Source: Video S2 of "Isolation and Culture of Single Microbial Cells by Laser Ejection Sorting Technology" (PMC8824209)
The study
The authors build a three-layer LIFT chip (25-nm aluminium film on glass, about 3 µm agar medium, then a thin liquid layer holding the cells). A single 532-nm, 5-ns laser pulse is focused on the aluminium under a chosen cell to drive it off the chip towards a receiver. They test the method on yeast and bacteria.

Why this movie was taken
It is a side view of one ejection attempt on a single yeast cell (Saccharomyces cerevisiae; strain not stated), filmed with a high-speed camera at 11,010 frames per second (about 91 µs between camera frames). The pulse energy given for yeast is 500 nJ. The image is greyscale with no fluorescent marker. Single panel: the LIFT chip is at the top, the receiver below, with a gap between. Printed text and green arrows mark the chip, the yeast cell, the receiver and a site on the receiver; they are annotations, not signal. No clock or scale bar is visible; the gap size is not stated for this movie. The file contains many repeated frames.

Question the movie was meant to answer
What happens to the targeted cell after the laser pulse, where does it go, and how fast?

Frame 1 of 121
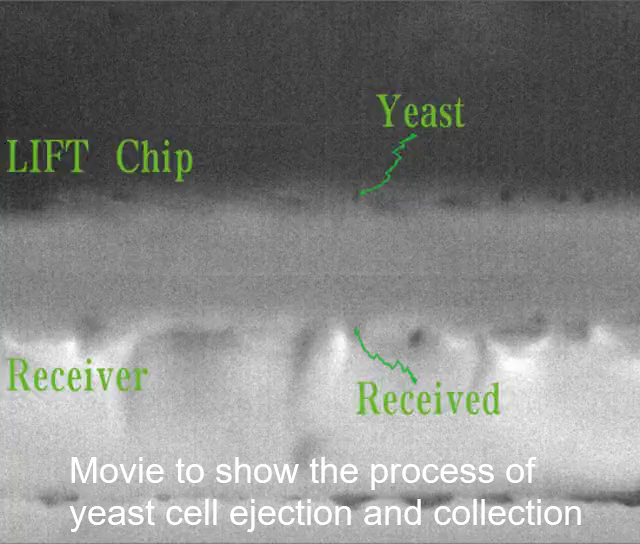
The targeted budding yeast cell appears to be still held on the underside of the chip, before any visible ejection. *S. cerevisiae* is a non-motile fungus, typically about 5 µm across, with a stiff wall of glucan, mannoprotein and chitin around a turgid cell, so it cannot leave the chip by itself. The thin liquid layer probably holds it by capillarity and weak adhesion to the agar beneath.

In LIFT generally, the metal film absorbs the pulse and heats within nanoseconds, and a rapidly expanding vapour pocket pushes the overlying material outward. Here the roughly 3 µm of agar should transmit that push while shielding the cell from heat and metal debris. The experiment asks whether this impulse can overcome the liquid's hold and carry one cell across the gap, and how fast.

The marked cell is barely resolved as a faint dark speck at the chip's lower edge, with similar specks farther along that could be neighbouring cells. The gap shows no jet, droplet or cell in flight. The receiver's uneven surface already carries dark bodies, including one beside the marked landing site, so these cannot count as arrivals. Without a fluorescent marker, this view reports position, not viability.

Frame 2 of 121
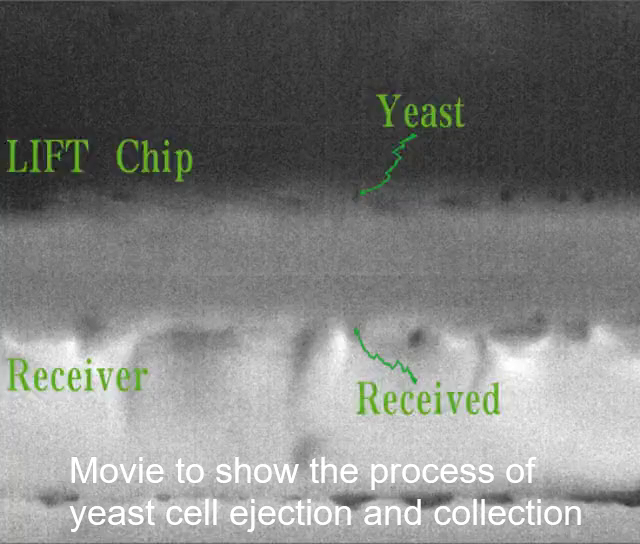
The yeast cell has not visibly moved, but this step carries almost no information about it. The faint speck, its neighbours and the fine grain of the whole picture repeat, and only the overall brightness drops, so this is probably the same camera exposure shown again rather than a later moment of about 91 µs.

The liquid film and agar therefore hold the cell in the one instant seen so far, with the gap empty and the bodies on the receiver unchanged. The repeat cannot show whether the cell is steady, sagging or slowly detaching. A yeast cell weighs so little that surface tension in a thin wet film would normally far exceed its weight, so slow detachment under gravity would not be expected in any case.

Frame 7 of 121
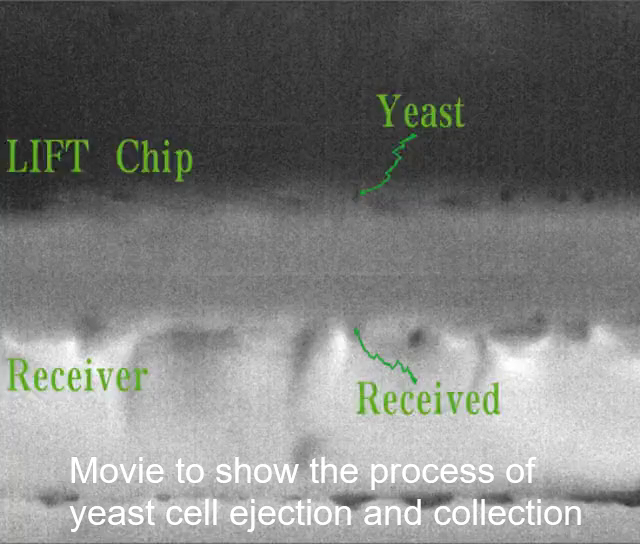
The targeted yeast cell is still pictured on the underside of the chip, with its neighbours in place and no cell, jet or droplet in the gap. The grain is essentially the same as before, so this is probably still the first camera exposure, and nothing new has been learned about how firmly the film holds the cell.

The exposure itself appears to precede any effective pulse. In LIFT generally, the vapour pocket forms and pushes within nanoseconds to microseconds, far less than one 91 µs camera interval, so a successful pulse would be expected to show as an abrupt change between two camera exposures rather than a gradual peeling of the cell from the film. No bulge is seen under the cell, although one only a few micrometres high could go unresolved here.

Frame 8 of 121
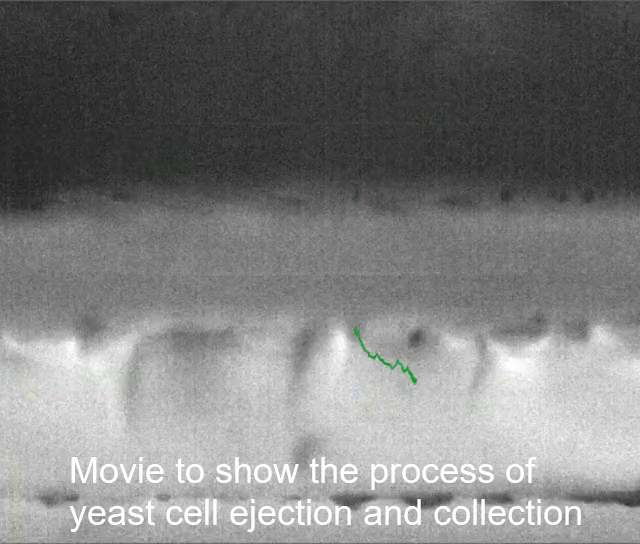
The yeast cell is still waiting in its liquid film. With the pointer that overlapped it now gone, a small dark speck remains at the chip's lower edge, in line with its neighbours, and no cell or fluid crosses the gap. Only the annotations changed, so there is still no sign that a pulse has broken the film's hold.

The unobstructed view makes the cell's starting position more secure, although the speck is too faint to show a bud or the cell's outline. The marked receiver site lies almost directly opposite the cell, so a push perpendicular to the chip would carry it there by a nearly straight path. That marker anticipates the outcome; no arrival is visible yet. The dark body to one side of the site was already present and is unchanged, so it should not be mistaken for the transferred cell later.

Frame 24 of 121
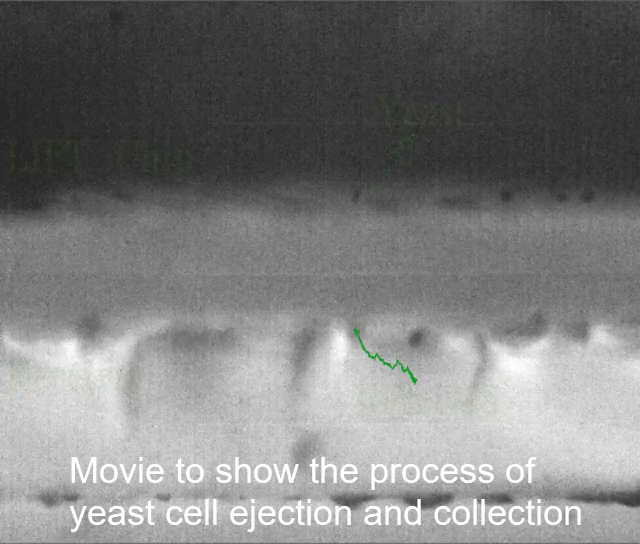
The yeast cell stays held in its liquid film. Its small dark speck keeps its place among its neighbours at the chip's lower edge, and no jet, droplet or cell enters the gap. The receiver has gained nothing either: the dark body beside the marked site is unchanged, and the slight tonal differences there come from lettering fading in, not from fluid arriving or spreading.

The image grain is renewed about midway through, probably the first new camera exposure of the movie. If so, the cell was held through roughly 91 µs. That is long enough to show a pulse-driven departure, which did not happen, but far too short for evaporation or slow drainage of the film to show, so the neighbours' stillness says nothing about drying. Nothing yet bears on the cell's speed or route, and the pulse has probably still not fired.

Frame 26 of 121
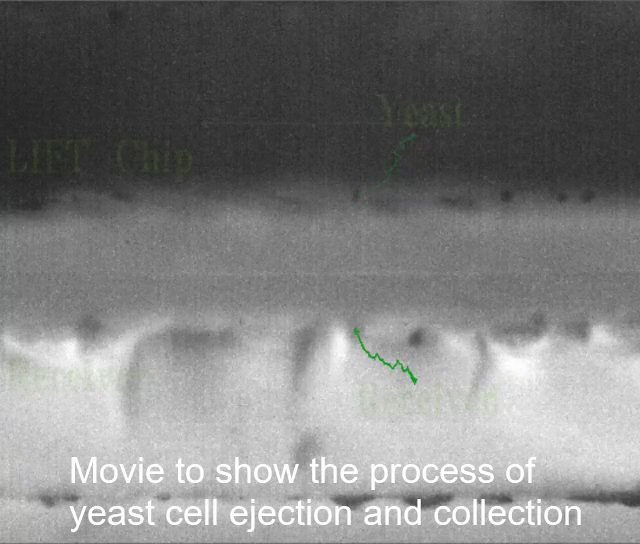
The yeast cell has not visibly left its liquid film. Its speck is still in line with its neighbours at the chip's lower edge, although the returning pointer now partly covers it, and no cell, droplet or jet occupies the gap. The receiver has collected nothing new: the dark body beside the marked site stays put, and its slightly altered outline is no larger than the image grain.

The grain itself changes at the end of this interval, so at least one new camera exposure may have been taken, but compression could do the same. If it is a new exposure, the cell remained held for roughly another 91 µs, which would fit a stable capillary hold with no effective pulse yet. A complete flight between the sampled images is unlikely, because the speck remains at its starting place.

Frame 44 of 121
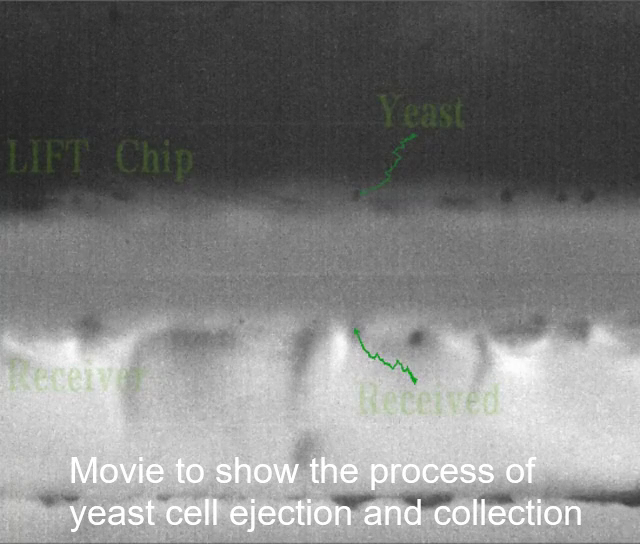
The targeted yeast cell is still held in its liquid film. Its faint speck remains at the chip's lower edge beneath the pointer, the neighbouring cells have not shifted, and no jet or droplet bridges the gap to the marked receiver site. The dark body beside that site is also unchanged, so there is no evidence of delivery yet.

The image grain is renewed partway through the interval and then stays nearly fixed, which probably means one new camera exposure shown repeatedly. If so, the cell has stayed put for only about another 91 µs, and this does not test the film's hold over any longer period. A tiny dark dot now sits at the receiver's edge, well to one side of the target's straight path. With the cell still in its starting place, the dot is more likely grain or debris than a transferred yeast cell. An effective pulse has probably still not reached the cell.

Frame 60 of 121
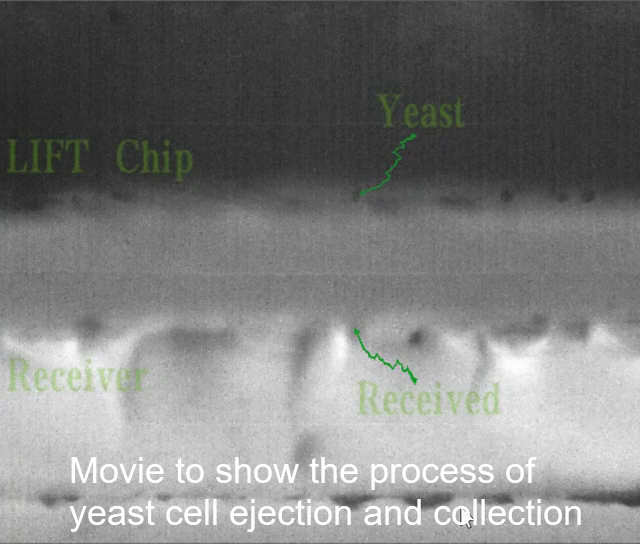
The targeted yeast cell has still not left its liquid film: its faint speck stays beside the pointer tip, its neighbours keep their places along the chip's lower edge, and no cell, droplet or jet enters the gap. The bodies on the receiver, including the one beside the marked site, are also where they were, so nothing has been delivered.

The tiny dot noted earlier at the receiver's edge has faded into the background as the grain was renewed. This favours noise over a settled yeast cell, which would be expected to persist once it had stuck to a wet surface. The grain is renewed twice here, once midway and once at the end, probably two more camera exposures. If so, the capillary hold lasted through roughly another 180 µs with no sign of a vapour-driven push. The pulse has probably not yet acted on this cell, and its speed and route remain unmeasured.

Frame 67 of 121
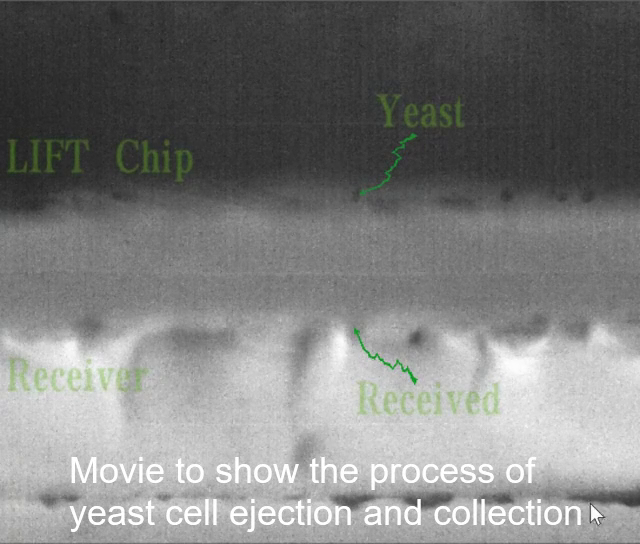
The yeast cell is still held in its liquid film, and this interval adds no sign of a laser impulse. Its faint speck remains beside the pointer tip, the neighbouring cells keep their places along the chip's edge, and the gap contains no cell, droplet or jet. The receiver has gained nothing at the marked site, and the dark body beside it has not moved. The only other change is in fine grain, including over parts of the gap far from the target.

A computer cursor travels across the caption while the specimen stays still, so this is probably a screen recording of slowed or stepped playback. The long wait we see is therefore not the cell's own waiting time, and may amount to no more than a camera interval or so. The stillness fits a capillary hold that has not yet been challenged, but it cannot show how strong that hold is.

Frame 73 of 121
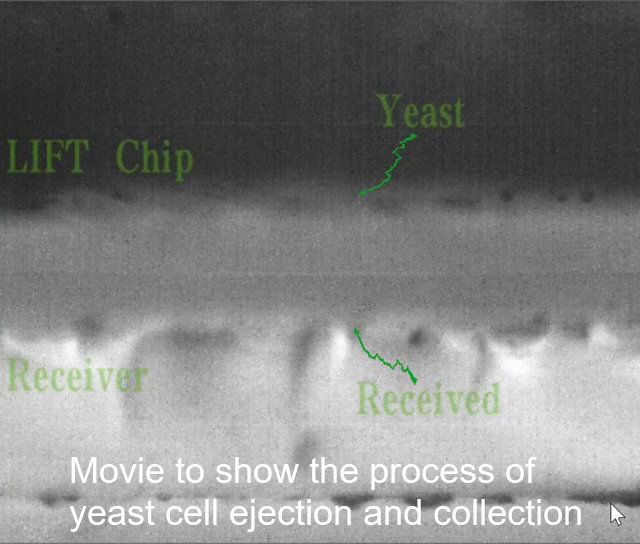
The yeast cell has probably just been ejected. Its dark speck beside the pointer tip persists through most of the interval and then is missing when the image grain is renewed, while the neighbouring specks stay in place, as does a diffuse dark patch on the chip only about three cell widths away. So selective a loss fits a push focused under one cell, breaking its capillary hold without stripping the surrounding film, and argues against general drying or a shift of the chip. With so faint a speck, a contrast change cannot be fully excluded until its absence persists.

The departure is abrupt, with no preceding sag or neck of fluid, as expected if the vapour pocket in the metal layer expands and collapses between exposures. The marked receiver site is still bare, so the cell has not been caught there, and the dark body beside it was already present. If the cell has left, it is probably already in the gap, moving fast enough to blur into the background. Neither landing nor speed is established.

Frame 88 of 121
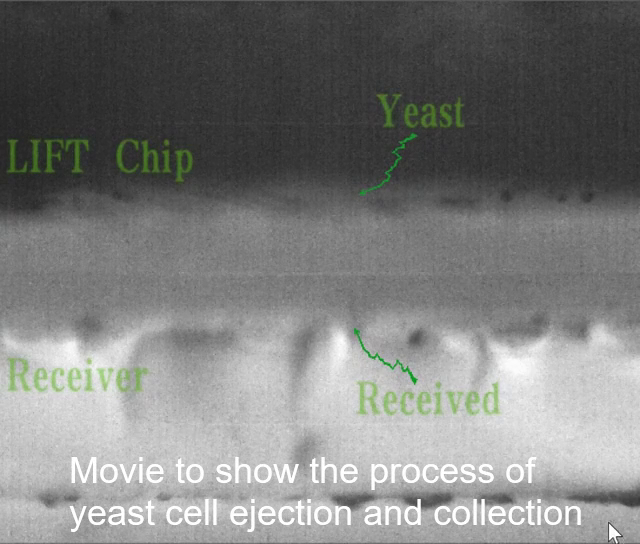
The yeast cell stays missing from its starting place on the chip, which strengthens the reading that it was ejected. The neighbouring cells are still held, and the film shows no lasting bulge or trailing thread of fluid, so the impulse seems to have been local and brief. In LIFT generally, the vapour pocket collapses within microseconds and the ejected cell then coasts, slowed by air drag.

The specimen holds still for most of the interval, probably one exposure shown repeatedly, until the grain is renewed at the end. The cell is then probably seen in flight, about one to two cell widths short of the marked receiver site and almost straight across from where it sat. It appears as a very faint smudge drawn out along the flight path, some three cell widths long, as a cell moving during the exposure would look; liquid carried with it is the other possibility. The smudge is only modestly above the grain, so identity rests on its place and timing. If it is the cell, it covered most of the gap in roughly one to two camera intervals, about 90–180 µs; without a known gap, that gives no speed. The older dark body beside the site is unchanged.

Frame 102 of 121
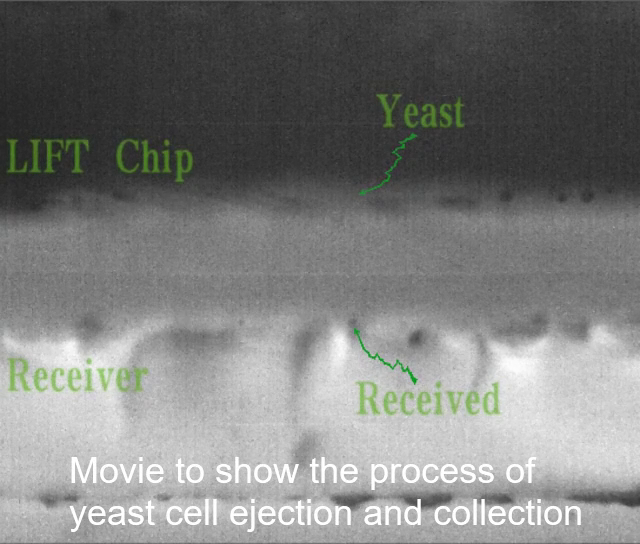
The yeast cell has probably now been caught by the receiver. The faint smudge just above the marked site persists for the first part of the interval; then, as the grain is renewed, it gives way to a darker, compact body at the receiver surface that stays put. This strengthens the earlier reading of an arriving cell. The body lies almost opposite the empty starting place, so the push was nearly perpendicular to the chip, and the older dark body nearby is unchanged.

If each grain renewal is one 91 µs exposure, touchdown came within about two to three intervals of the cell's last view on the chip. The short final step need not mean slow flight, because the cell could have landed early in that interval. Air drag can slow a 5 µm particle within roughly 100 µs, probably softening the impact, and surface wetting probably then holds it. No splash or rebound is resolved, and survival cannot be judged here.

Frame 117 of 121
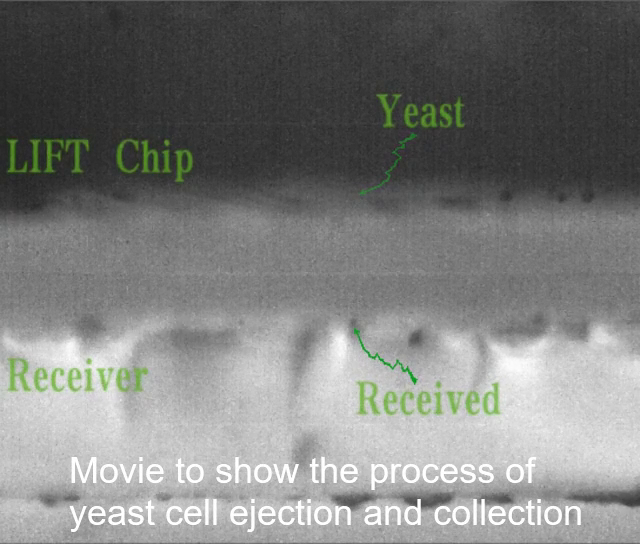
The yeast cell has probably stayed where it was caught. The small dark body at the marked receiver site keeps its position through another renewal of the image grain, as a stuck cell should and as the short-lived noise dots seen earlier did not. This strengthens the reading of a completed transfer, though the body is too small to identify as yeast by its outline.

If the new grain marks another 91 µs exposure, the cell neither rebounded nor slid visibly after contact. A wet receiver surface, or liquid carried along with the cell, would probably dissipate its small momentum and hold it by capillarity. Its starting place on the chip still looks empty and the neighbouring cells remain held, so nothing suggests a second ejection or a delayed loss of film. Speed still cannot be calculated without the gap size, and staying put says nothing about survival, which would need regrowth or a viability test.

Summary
A yeast cell cannot leave a surface by itself; a thin liquid film, probably by capillarity, held this one on the chip. In LIFT, the metal film absorbs the pulse, and expanding vapour pushes the overlying agar and cell outward. The laser, vapour and agar motion are not visible here.

The cell stayed in place from frame 1 to frame 72, with no sag or bulge. At frame 73 its speck had vanished while neighbouring specks remained, and the marked receiver site was still bare. At frame 88 a very faint smudge drawn out along the flight path, probably the cell in motion, lay one to two cell widths short of the receiver. At frame 97 a compact body sat at the marked site, and it was still there at frame 117, so the cell was probably caught and held by wetting.

Repeated frames stretch this playback: the 121 frames hold about ten camera exposures, the first filling frames 1–16. If these are consecutive 91 µs exposures, the whole movie spans under a millisecond. The cell left between two exposures and landed between two later ones, so its flight lasted more than one and less than three intervals, about 90–270 µs. Survival was not tested.

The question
The movie answers this partly. The targeted cell probably left the chip, crossed almost perpendicular to it and stuck to the receiver almost opposite its starting place, about 2° off the straight line. Frame 73 shows the loss; frames 97–117 show the new body, which is absent before. Continuous flight was not captured: one exposure, from frame 88, gives only a faint candidate, so identity rests on alignment and timing.

Speed cannot be measured without a scale. Taking the round specks as 5 µm yeast, I guess a gap of about 60 µm, giving an average of roughly 0.2–0.7 m/s. The authors' supplement (Fig. S10) gives about 0.35 m/s for this transfer, inside that range.

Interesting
1. The neighbours stayed put, so the push may release one cell without disturbing others. I am fairly sure for the clear specks, but they sit roughly a dozen cell widths away; a diffuse patch about three widths away also stayed, though it may not be yeast. Firing at cells with progressively closer neighbours would show the true selectivity.

2. The cell probably slowed before landing, because air drag should cut the speed of a 5 µm cell to about a third in every 85 µs. The authors' Video S1 supports this: a cell marked as rebounding nearly stops in mid-gap within a few frames, each step about 0.3–0.4 of the last, then drifts slowly back toward the receiver. An average near 0.35 m/s would then mean a launch nearer 0.9 m/s and a softer landing. Confidence is moderate for the drag and low for this cell's speeds. Faster filming with a scale bar would test it.

3. This cell stuck where the one in Video S1 rebounded. Landing speed, carried liquid or the local receiver surface could each decide this, and neither movie says which. No jet, lasting thread or splash was resolved, but a thin coat or microsecond jet would escape this camera. Dye in the film would measure carried liquid; propidium iodide, a cell-wall stress reporter and regrowth after landing would reveal damage.

